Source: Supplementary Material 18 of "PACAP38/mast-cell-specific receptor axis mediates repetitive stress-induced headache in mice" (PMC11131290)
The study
The authors subject male mice to repeated restraint stress or inject the neuropeptide PACAP38 into the dura. They compare wild-type mice with mice lacking the mast-cell receptor MrgprB2, testing behaviour and sensory neuron activity.

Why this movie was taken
It is one of 18 movies of the intact trigeminal ganglion, exposed in a living, anaesthetised mouse. Pirt-GCaMP3 is expressed in almost all primary sensory neurons (green, brighter when calcium rises). The frames carry no labels and the file numbering is ambiguous. It is probably one of the capsaicin movies (500 µM, 10 µl, injected into facial skin in the V1 region after four baseline cycles, needle already in place), but the mouse group (wild-type or knockout, stressed or PACAP38-injected) is unsure. Single panel, 15 frames, 512 × 512 pixels. The interval between movie frames and the scale are not given.

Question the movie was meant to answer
Which neurons of the ganglion, if any, change their calcium signal during the recording, when, and where?

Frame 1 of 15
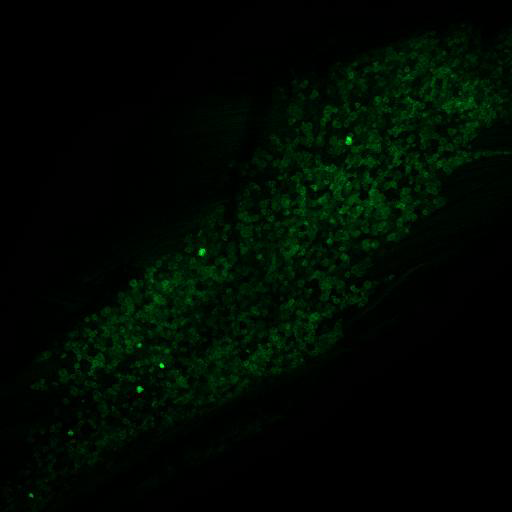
The trigeminal ganglion holds the cell bodies of the sensory neurons that serve the face and, through V1 especially, the dura. Each neuron sends one axon branch to the periphery and another to the brainstem, and when spikes reach the soma, voltage-gated calcium channels open and GCaMP3 brightens. A stimulus to facial skin, whether capsaicin opening TRPV1 channels or touch opening mechanically gated ones, should therefore light up the somata whose endings it reaches; nothing in this frame shows which will be given. The wider study asks whether stress or PACAP38, acting through MrgprB2 on mast cells, leaves these neurons more excitable. In other work, mice lacking MrgprB2 or carrying its human homologue show that PACAP acts partly through this receptor to produce migraine-like behaviour [PMC10387048], and mast-cell mediators such as histamine can activate meningeal nociceptors [PMC13017544].

At this point the ganglion is mostly quiet. Hundreds of packed somata show only dim resting GCaMP3, many as rings because the indicator is largely kept out of the nucleus, and dark gaps between them probably hold axon bundles, vessels or neurons out of focus. About half a dozen scattered cells already stand out, five of them strongly, and most lie well apart. They may be firing spontaneously, be irritated by the surgery, or be damaged cells with persistently high calcium; only later frames can tell, since a lasting signal would argue against brief firing.

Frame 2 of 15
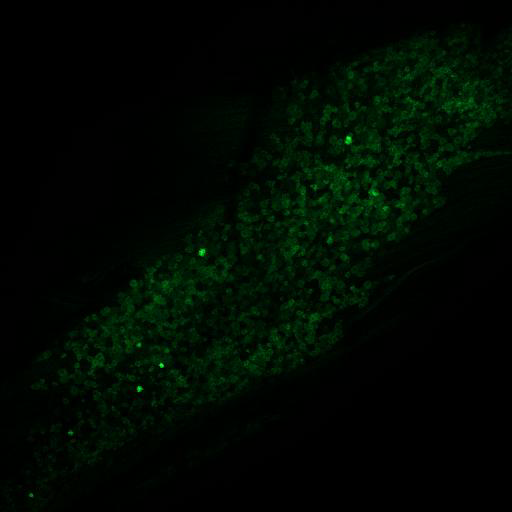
Three neurons have probably begun to fire on their own. The strongest, in the denser, middle-to-upper part of the ganglion, has raised its GCaMP3 by about 64% over a resting level it held a frame ago. A second soma two to three cell widths away is up by about 40%, as is a third, well apart from them in mid-ganglion, while the somata packed around each stay at rest. Rises confined to single cells suggest spikes in those axons or somata opening their calcium channels. No stimulus is marked yet, so this is best read as spontaneous activity or irritation from the surgery; the tissue itself did not shift. Whether the signals last is still unknown.

Two other somata, modestly raised in the first frame, have meanwhile fallen to rest, so firing was already turning over between cells when recording began. The five strongly bright cells are still bright at about the same level. That weakens the idea of a single brief burst in each and favours sustained firing or persistently high calcium, including from damage, though two frames cannot separate these.

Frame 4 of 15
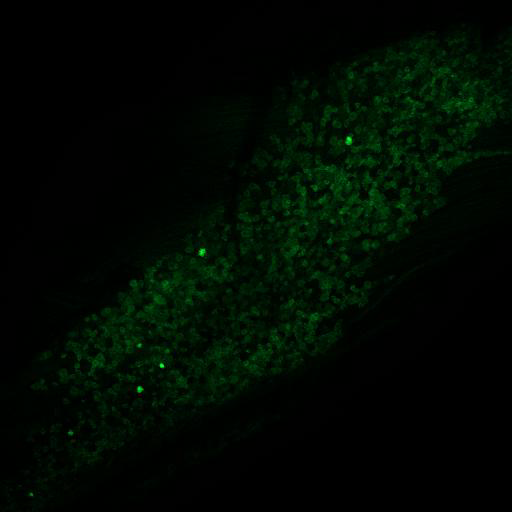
The neurons that fired at the last view have already cleared their calcium: GCaMP3 in all three was back at rest one frame later and remains there. That fits short bursts of spikes, after which membrane and ER pumps and mitochondria probably removed the calcium. In that same intervening frame a different soma, in mid-ganglion, roughly doubled its signal, and it too has now recovered. The surrounding somata kept their shape and brightness, so a focus shift is an unlikely cause. How fast this turnover is cannot be read here, since the frame interval is not given; in a comparable dorsal root ganglion preparation one frame took 10 s [PMC9330736], so a one-frame rise need not be a very fast one.

The five strongly bright cells have not dimmed through four frames. Against the recovery of the others, they look different: they are either firing continuously or failing to restore low calcium, as damaged cells would. If each frame is one imaging cycle, this completes the baseline. It ends with no rise under way, but sparse firing in several neurons has already occurred before any marked stimulus.

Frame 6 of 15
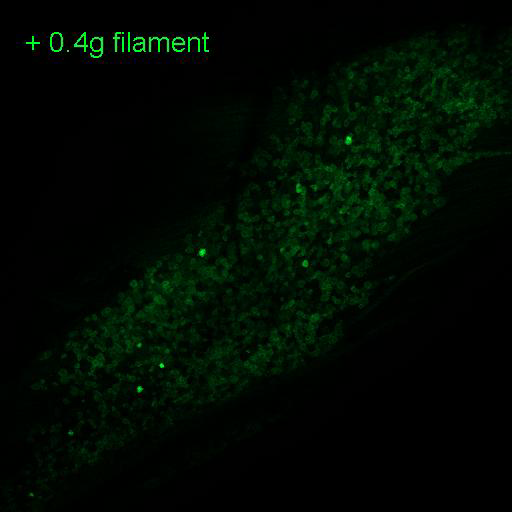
A filament pressed on the skin may have driven three neurons to fire. The on-screen label "+ 0.4g filament" shows that this is a mechanical test, although it does not say where the filament touched or exactly when. When the label first appears no soma responds. One frame later, two separate neurons in the middle of the ganglion more than double their GCaMP3, and a third, about four cell widths from one of them, rises by about 60%.

Skin indentation probably opens mechanically gated channels such as Piezo2 in their endings, and the resulting spikes let calcium into the soma. The one-frame lag need not be biological, as the press may have come late in that frame's scan. Their neighbours stay at rest, as expected if only axons ending under the filament are engaged, although GCaMP3 can miss cells firing few spikes. None of the three had fired during baseline, and the two strongest exceed any baseline burst. The number is no proof, however: three neurons also rose in a single baseline frame with no stimulus marked, so spontaneous firing remains possible.

The five strongly bright cells hardly change, so their calcium is independent of this stimulus.

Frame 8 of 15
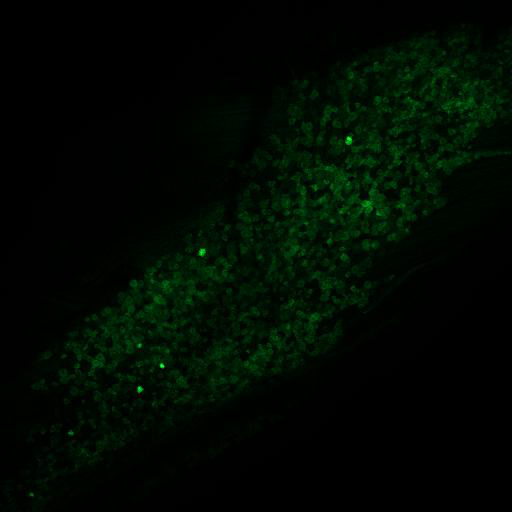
The three neurons that lit up under the filament have cleared their calcium. Their somata were back at resting level one frame later, as the label disappeared, and they remain there. This supports short spike bursts that ended with the press, although the baseline bursts faded just as fast, so recovery speed alone does not prove touch drove them. In that same frame a small spot toward the upper part of the dense region rose weakly, by about a third.

With the label gone, a new calcium rise appears in the dense part of the ganglion nearer its far edge. GCaMP3 more than doubles in an irregular, petal-like patch wider than one resting soma, and a neighbour beside it rises by about two thirds. The patch may be a neuron just below the focal plane, its light escaping between overlying somata, or a few adjoining neurons active together; in other work, neuron-to-neuron coupling increased in the trigeminal ganglion in an itch model, and synchronous firing of neighbours has been reported in dorsal root ganglia in pain models [PMC8909456]. It could be an after-discharge or spontaneous firing.

The five strongly bright cells remain lit, unaffected by the end of the stimulus.

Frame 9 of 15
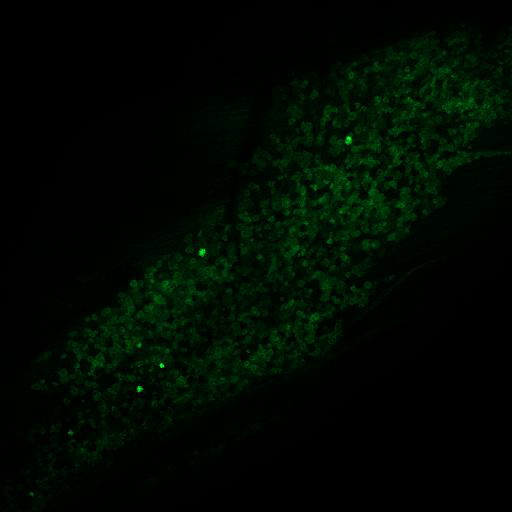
The ganglion has returned to rest. The petal-like patch near its far edge has cleared its calcium within one frame, and the weaker cell beside it has recovered too, leaving both at their resting levels. No other neuron takes over. The rise therefore lasted no longer than the earlier bursts, which fits a brief volley of spikes and argues against a prolonged after-discharge from the filament. That patch and neighbour faded together is compatible with one deeper neuron or with a few active together, so their origin stays open.

With the several bursts during baseline, this makes brief firing outside the labelled press at least as common as firing during it. Background activity is thus likely, and three cells responding during the press are only modest evidence for touch.

The five strongly bright cells still hold high GCaMP3 signal while others rise and recover around them, which further favours continuous firing or impaired calcium clearance in those cells.

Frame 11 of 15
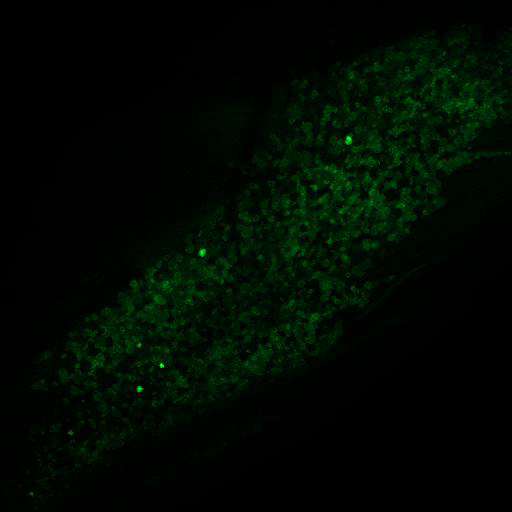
A single neuron in the middle of the ganglion has fired and recovered while no filament label is shown. Its soma rose to more than double its resting signal for one frame and was back among its neighbours by the next. The GCaMP3 signal was brighter around the rim than in the centre, as expected of a soma in focus with the indicator largely excluded from its nucleus, so this event, unlike the petal-like patch, can be assigned to one cell. A brief volley of spikes, with calcium then pumped out or taken up by the ER and mitochondria, is the likely cause. In the current frame only two small, weak rises can be found, one in the upper dense region and one toward the middle of the ganglion's length; I would not lean on either.

This further burst outside the labelled press strengthens the case for background firing and weakens the link between touch and the earlier responders. A late after-discharge is possible, but the quiet frame before it makes that less likely. The five strongly bright cells are unchanged.

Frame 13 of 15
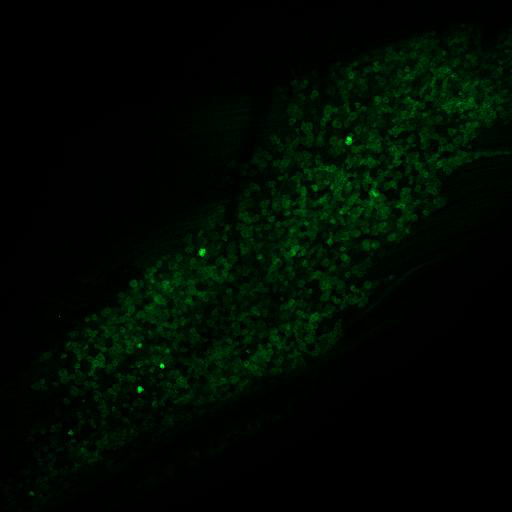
A neuron that fired during baseline has fired again, with no filament label shown, so the ganglion's background activity includes repeat bursts from the same cell. This is the soma in the dense region that was the strongest at the second frame: its GCaMP3 again has the same slightly elongated outline and reaches almost the same level, after staying at rest in all the frames between. Such repetition is what an intrinsically irritable or steadily driven neuron would do, and touch is not needed to explain it.

Other neurons take turns with it. One in mid-ganglion more than doubled its signal for one frame and was back near rest by the next. Two more are up now, a few cell widths apart toward the centre: one by about half after a slight rise in the frame before, the other, dimmer at rest, by about 60%. The repeating neuron lies far from both, so independent bursts remain the simplest reading overall, though the central pair may share input.

The cells seen during the press hardly stand out in number from this background. Stress or PACAP38 could raise such firing through sensitisation, but surgery could too, and one movie without its control cannot tell. The five strongly bright cells have not changed.

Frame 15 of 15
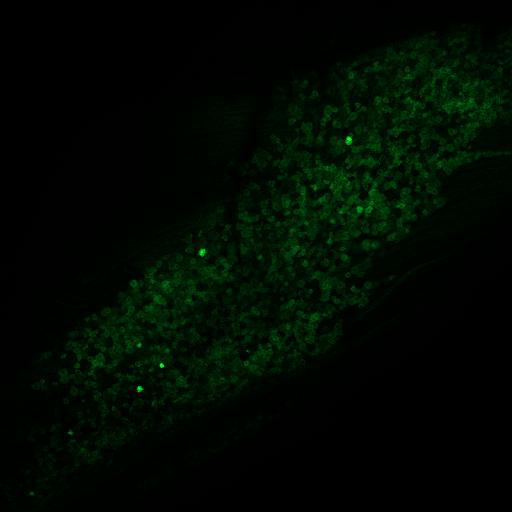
Two neighbouring neurons have raised their calcium together in the dense region, after a frame in which only one weak rise, near the ganglion's far end, could be found. One soma is compact and bright, nearly double its resting level; the other, about a cell's width away, is weaker and ring-like. Neither is wholly new to activity. The compact one lies where a soma was modestly raised in the very first frame and is probably the same cell, and the ring-like one partly overlaps the petal-like patch seen just after the press, so it may have contributed to that rise. They lie two to three cell widths from the neuron that fired twice, which had cleared its calcium within a frame. Coincident bursts, shared input or coupling between neighbours could explain the pair. The movie ends before their recovery can be seen.

Across the recording, the ganglion shows sparse calcium rises, at most three clear ones in any frame, before, during and after the press, with no large group responding to the filament. The five strongly bright cells held their signal throughout, which fits sustained firing or damage. Two faint ones at the tapering end dimmed steadily, but the tissue there also drifted slightly out of register, so this is not evidence of falling calcium. Whether stress, PACAP38 or MrgprB2 affects this activity requires the control movies.

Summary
The trigeminal ganglion houses the somata of facial and dural sensory neurons. Spikes open their calcium channels, and GCaMP3 brightens until pumps and organelles clear the calcium. Most neurons stayed at rest throughout. Sparse firing was already present at baseline: two somata were modestly raised at frame 1, three rose at frame 2, and one doubled at frame 3. The "+ 0.4g filament" label appeared at frame 5. Three mid-ganglion neurons brightened at frame 6, two more than doubling, and recovered by frame 7, as the label disappeared. This fits mechanically gated channels driving brief spike bursts, but does not prove it.

Without the label, a petal-like patch and a neighbour rose at frame 8 and cleared by 9. Single neurons more than doubled at frames 10 and 12. At frame 13 the strongest neuron of frame 2 fired again, along with two central cells. At frame 15 two neighbours were raised together, their recovery unseen. Weak rises occurred at frames 7, 11 and 14. Five scattered cells held high signal from start to end, through firing, damage or other causes. Real times are unknown.

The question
Partly answered. Few neurons changed, each rise mostly lasting one frame and at most three clear ones at a time: frame 2 mainly in the dense region, frames 3 and 6 in mid-ganglion, frame 8 toward the far edge, frames 10 and 12 in mid-ganglion, frame 13 in both, and frame 15 in the dense region. No large group responded. The label shows a 0.4 g filament test, not the suspected capsaicin. The two labelled frames held no more rises per frame than the rest (three in two frames, against about 1.6 per frame), so the three neurons of frame 6 are only candidate touch responders. Three companion filament movies, labelled at the same two frames, likewise show scattered firing before, during and after the label. The movie cannot reveal the effect of stress, PACAP38 or MrgprB2, as the mouse group is unknown.

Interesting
The same neuron fired at frames 2 and 13 with almost identical strength and no stimulus marked; companion movies also contain repeat firers. This is ongoing activity rather than touch, and I am confident of the cell's identity. In dorsal root ganglia, about 10% of neurons were classed as spontaneously active in control mice and about a third after inflammation [PMC11017743], so such firing alone does not show sensitisation. Nerve block and longer recordings would show where it arises.

Active cells cluster: most lie in the middle and dense parts of the ganglion, with many more close pairs than cells placed at random over the tissue would give. Shared input, local irritation, or coupling, which has been reported to rise in trigeminal ganglia in an itch model [PMC8909456], could explain this. I am fairly sure of the clustering, unsure of the cause. A gap-junction blocker would test it.

The persistently bright somata look filled, without the dark nucleus seen in resting rings. In cortical neurons, indicator filling the nucleus goes with poor responses [PMC9699699], but some briefly firing somata here look filled too, so the appearance does not settle it. The smallest might be autofluorescent non-neuronal cells. Confidence is low; a death dye, a neuronal marker and imaging without GCaMP would separate these.

